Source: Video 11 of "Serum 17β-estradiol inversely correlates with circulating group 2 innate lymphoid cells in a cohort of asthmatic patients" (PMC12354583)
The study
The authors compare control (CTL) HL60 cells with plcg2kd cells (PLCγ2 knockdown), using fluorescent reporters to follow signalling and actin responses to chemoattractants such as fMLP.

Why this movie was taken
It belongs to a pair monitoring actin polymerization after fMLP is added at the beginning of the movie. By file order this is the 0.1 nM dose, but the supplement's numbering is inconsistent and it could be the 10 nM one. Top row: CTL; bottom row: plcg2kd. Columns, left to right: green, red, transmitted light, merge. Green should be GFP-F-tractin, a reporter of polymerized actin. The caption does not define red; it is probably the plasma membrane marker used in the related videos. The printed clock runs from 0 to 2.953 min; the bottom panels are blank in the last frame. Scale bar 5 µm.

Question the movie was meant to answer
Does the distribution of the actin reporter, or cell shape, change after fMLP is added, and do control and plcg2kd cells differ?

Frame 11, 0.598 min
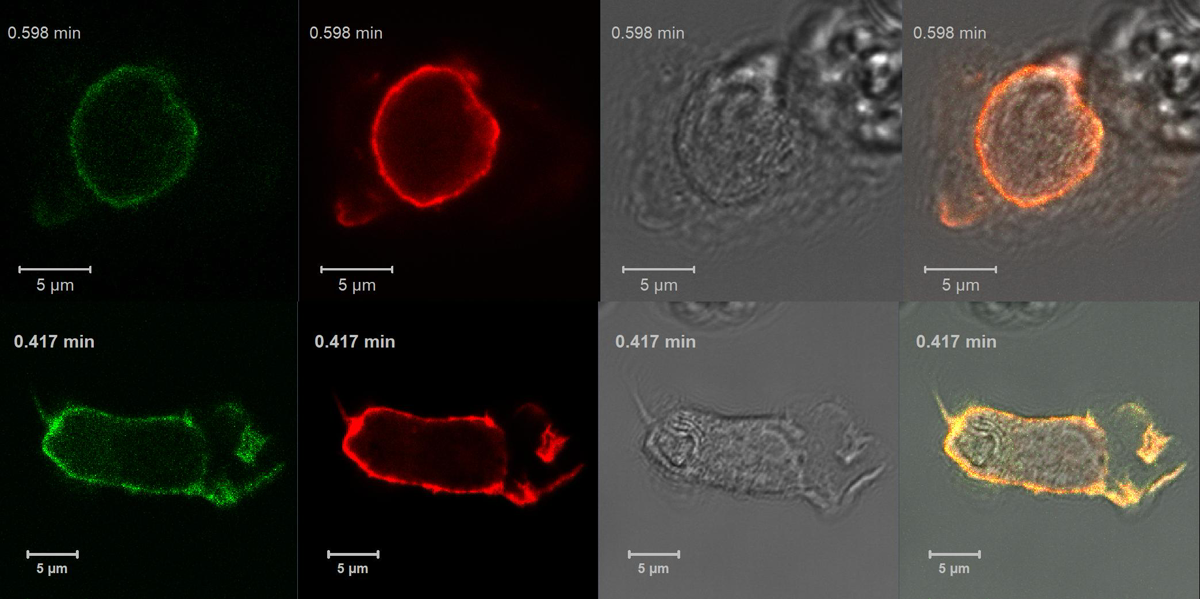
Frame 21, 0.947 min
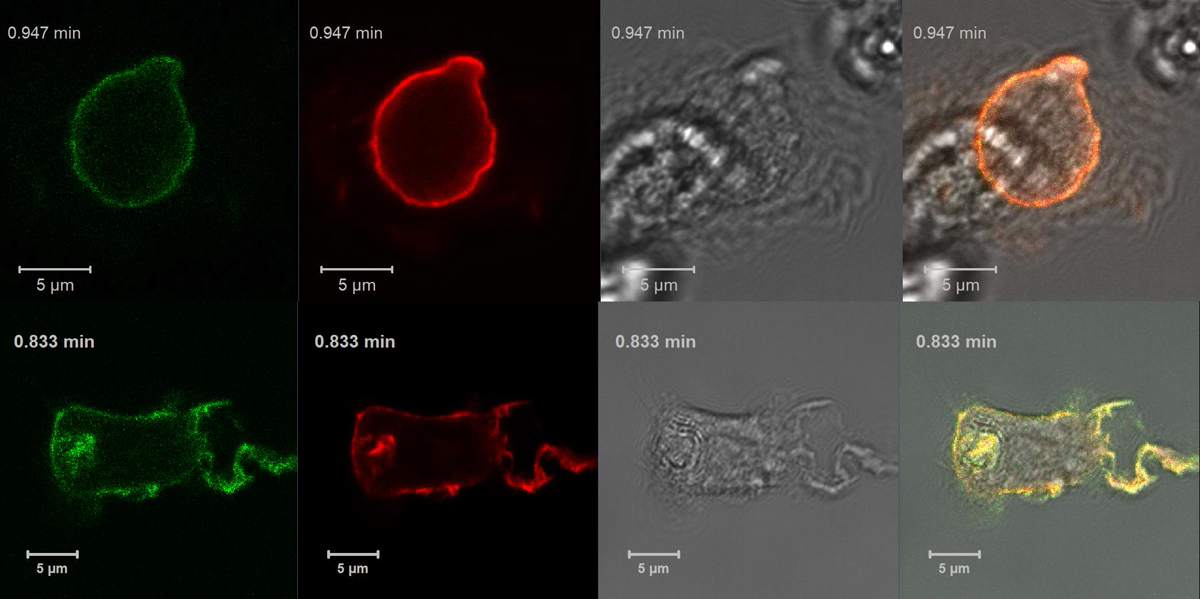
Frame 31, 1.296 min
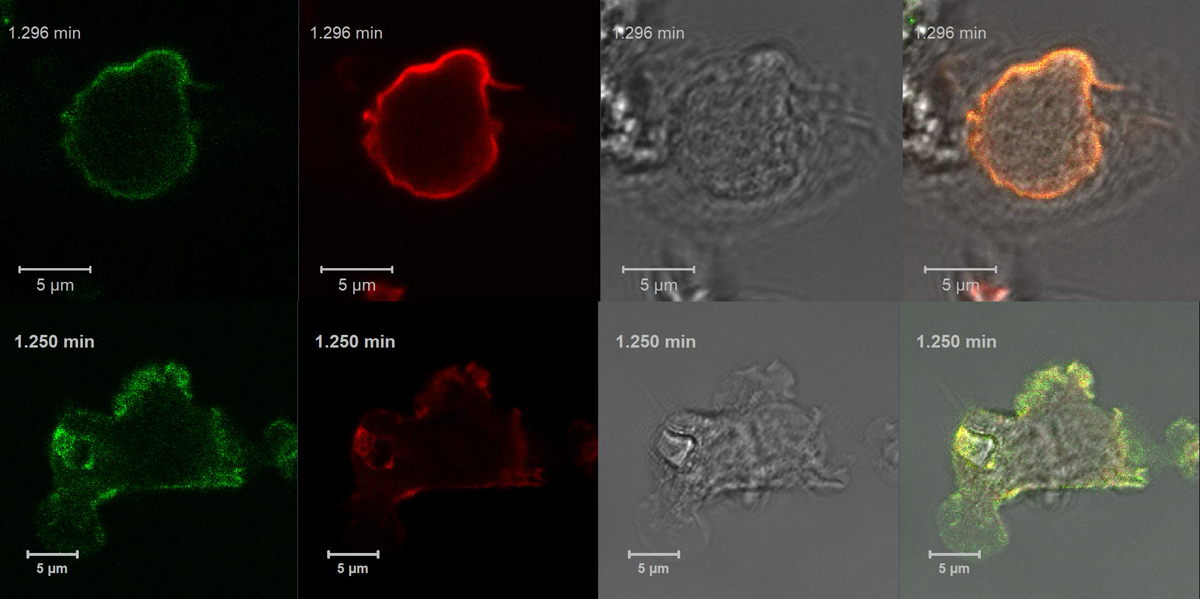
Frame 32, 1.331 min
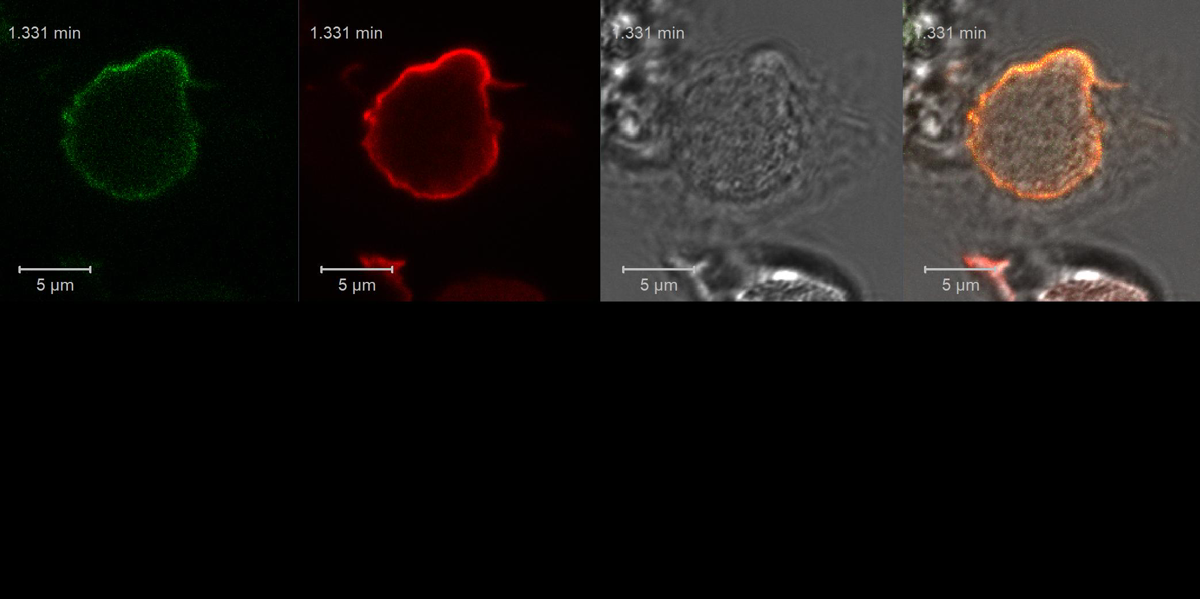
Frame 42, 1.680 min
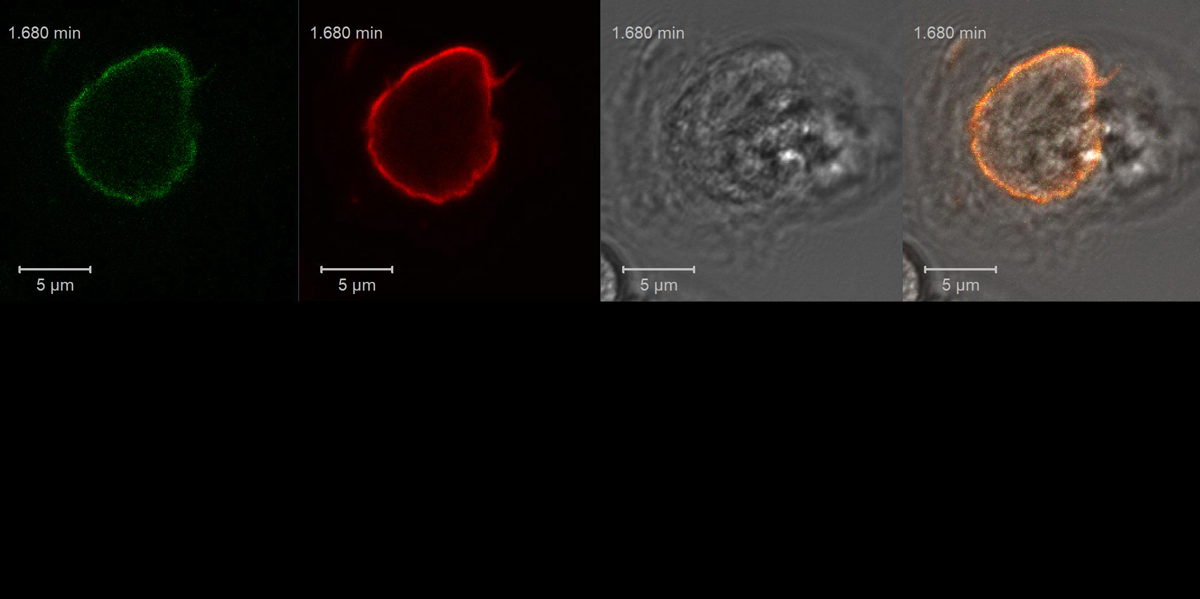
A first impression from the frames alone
An internal F-tractin patch becomes a rim around a refractile hollow. Seen: F-tractin and membrane marker gather inside this end from about 0.71 min (knockdown clock) and form a compact bright patch by 0.83-0.88 min. From 1.04 to 1.25 min a dark, wedge-shaped hollow, refractile in transmitted light, opens beside it with marker along its border. The patch sits at the end opposite the ruffling ribbon, so a second actin centre runs while the first is still active. Established: macropinocytic and phagocytic cups carry actin around a membrane-lined space, and PIP2/PIP3 turnover controls them. Inference: lowered PLCγ2 could spare PIP2 and favour cups, or this is a dorsal invagination entering focus. The recording stops before closure.

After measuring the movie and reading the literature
Actin patch over an already visible refractile body
In one PLCγ2-depleted cell, an actin- and membrane-rich patch and then a dark, partly rimmed hole appear in the imaged plane at a refractile body already visible when the movie began, and a single plane cannot show whether a cup opened there.

The test that matters cannot be run: this is one cell, one event, one optical plane, with no fluid tracer. What follows separates what is seen from what is not.

A neutrophil-like cell lacking PLCγ2, seconds after weak fMLP, ruffles at one end. The first reader saw a second event at the other end: an actin patch that becomes a rim around a hollow, perhaps a cup.

The patch is real. Green and red rise four- to five-fold at that spot between frames 13 and 22 while the cell body stays flat and total red falls. The hole is real too: a closed dark basin in 5 of 5 frames from 27 to 31, and in 0 of 5 tested frames before.

What is not established is that a hollow opened there. Transmitted light shows a refractile body about 3 µm wide at that place from the start, staying within one pixel through frames 3-25. In red, a dark spot lies inside it before the patch. The body then changes appearance in one 2.5 s step, and within two steps the segmented area grows by a third as a ruffle, a lobe and a distal piece enter the section. I infer that a compartment or fold already present is cut at changing height.

Three measurements go against this. The earlier dark spot is 1.1 µm from the later hole and is not dark in green. The hole's own site was not dark before the patch; it went bright and then dark, the order the first reader gave. The middle and right of the cell keep their texture through the switch (0.71 and 0.78), which excludes a simple stage jump and leaves only local movement. I therefore put plane change at about 55%, a cup at 20%, and real gathering on an old compartment at 15%. Because both markers rise together (0.93-0.97), actin-specific assembly is not shown.

No PLCγ2 effect can be claimed. The sequence occurs in 1 of 2 F-tractin knockdown cells and 0 of 2 controls, and rimmed hollows occur in a control cell in Video 9.

The supplied paper id is wrong; the source is PMC12354650. Its actin section and Figure 5 legend mention no internal structure; its Figure 5 could not be opened. The nearest opened paper concerns HL60 phagosomes, where PLC inhibition leaves more of them actin-coated. Macrophage work on cups points the other way.

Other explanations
1) New macropinocytic or phagocytic cup (about 20%). For: patch-then-hole order at the hole's own site, actin and membrane marker together, hole of 2-3 µm². Against: refractile body predates it, abrupt switch; closure and fluid entry untested.
2) Real actin and membrane gathering on an existing vacuole or phagosome (about 15%, the novel case). For: four- to five-fold local rise on a stationary body. Against: one cell, one plane, membrane marker rises equally.
3) Other, including a deforming solid particle or a display artefact (about 10%). A pure bleaching or scaling artefact is unlikely: local rise while total red falls and the reference is flat.
PLCγ2 loss favouring cups by sparing PIP2: untested, n = 1 event. Rimmed hollows also occur in a control cell, and a PLC inhibitor blocked M-CSF-induced macropinocytosis in macrophages, the opposite direction in another cell and stimulus.

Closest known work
Nearest: PMC7744523 (opened). In HL60 cells made macrophage-like, phagosomes carry F-actin and lose it; Syk-knockout cells rebuild it; PLCγ2 gathers around phagosomes, and the PLC inhibitor U-73122 raises the share with F-actin. Same: cell line, PLCγ2, actin around an internal compartment. Differs: opsonised targets, no fMLP, broad inhibitor and not PLCγ2 knockdown. Left as new: at most one unexplained event after fMLP in one knockdown cell.
PMC4310286 (opened): U73122 blocks M-CSF macropinocytosis in macrophages.
PMC13406137 (opened): primary human neutrophils form ruffles and cups after PMA through DAG-PKCβ-NOX2; no PLCγ2 knockdown in the passages read.
PMC5813501 (opened): Ras/PIP3 patches organise Dictyostelium cups.
PMC9630474 (opened in passages): same field, excess Ras and actin in capri-kd cells.
PMC5154761 (not opened, abstract): actin ring around PIP3 patches in cups.

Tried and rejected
Bleaching or scaling as cause of the patch: rejected. Simple stage focus jump at frames 25-26: not supported. Return of the tether as a focus marker: its transmitted contrast did not recover in the measured box (0.8-0.9 in frames 26-31, 4-7 in frames 3-15), so it gives no support to a return of focus. Automatic ring score on Video 9 printed no output. The closed-basin detector that replaced it finds the visible hole in frames 27-31 and hollows in Video 8, finds a hollow in 6 of 12 sampled Video 9 frames although rings are visible in others, and fires on ruffle gaps in Video 10; it is not used to compare genotypes.

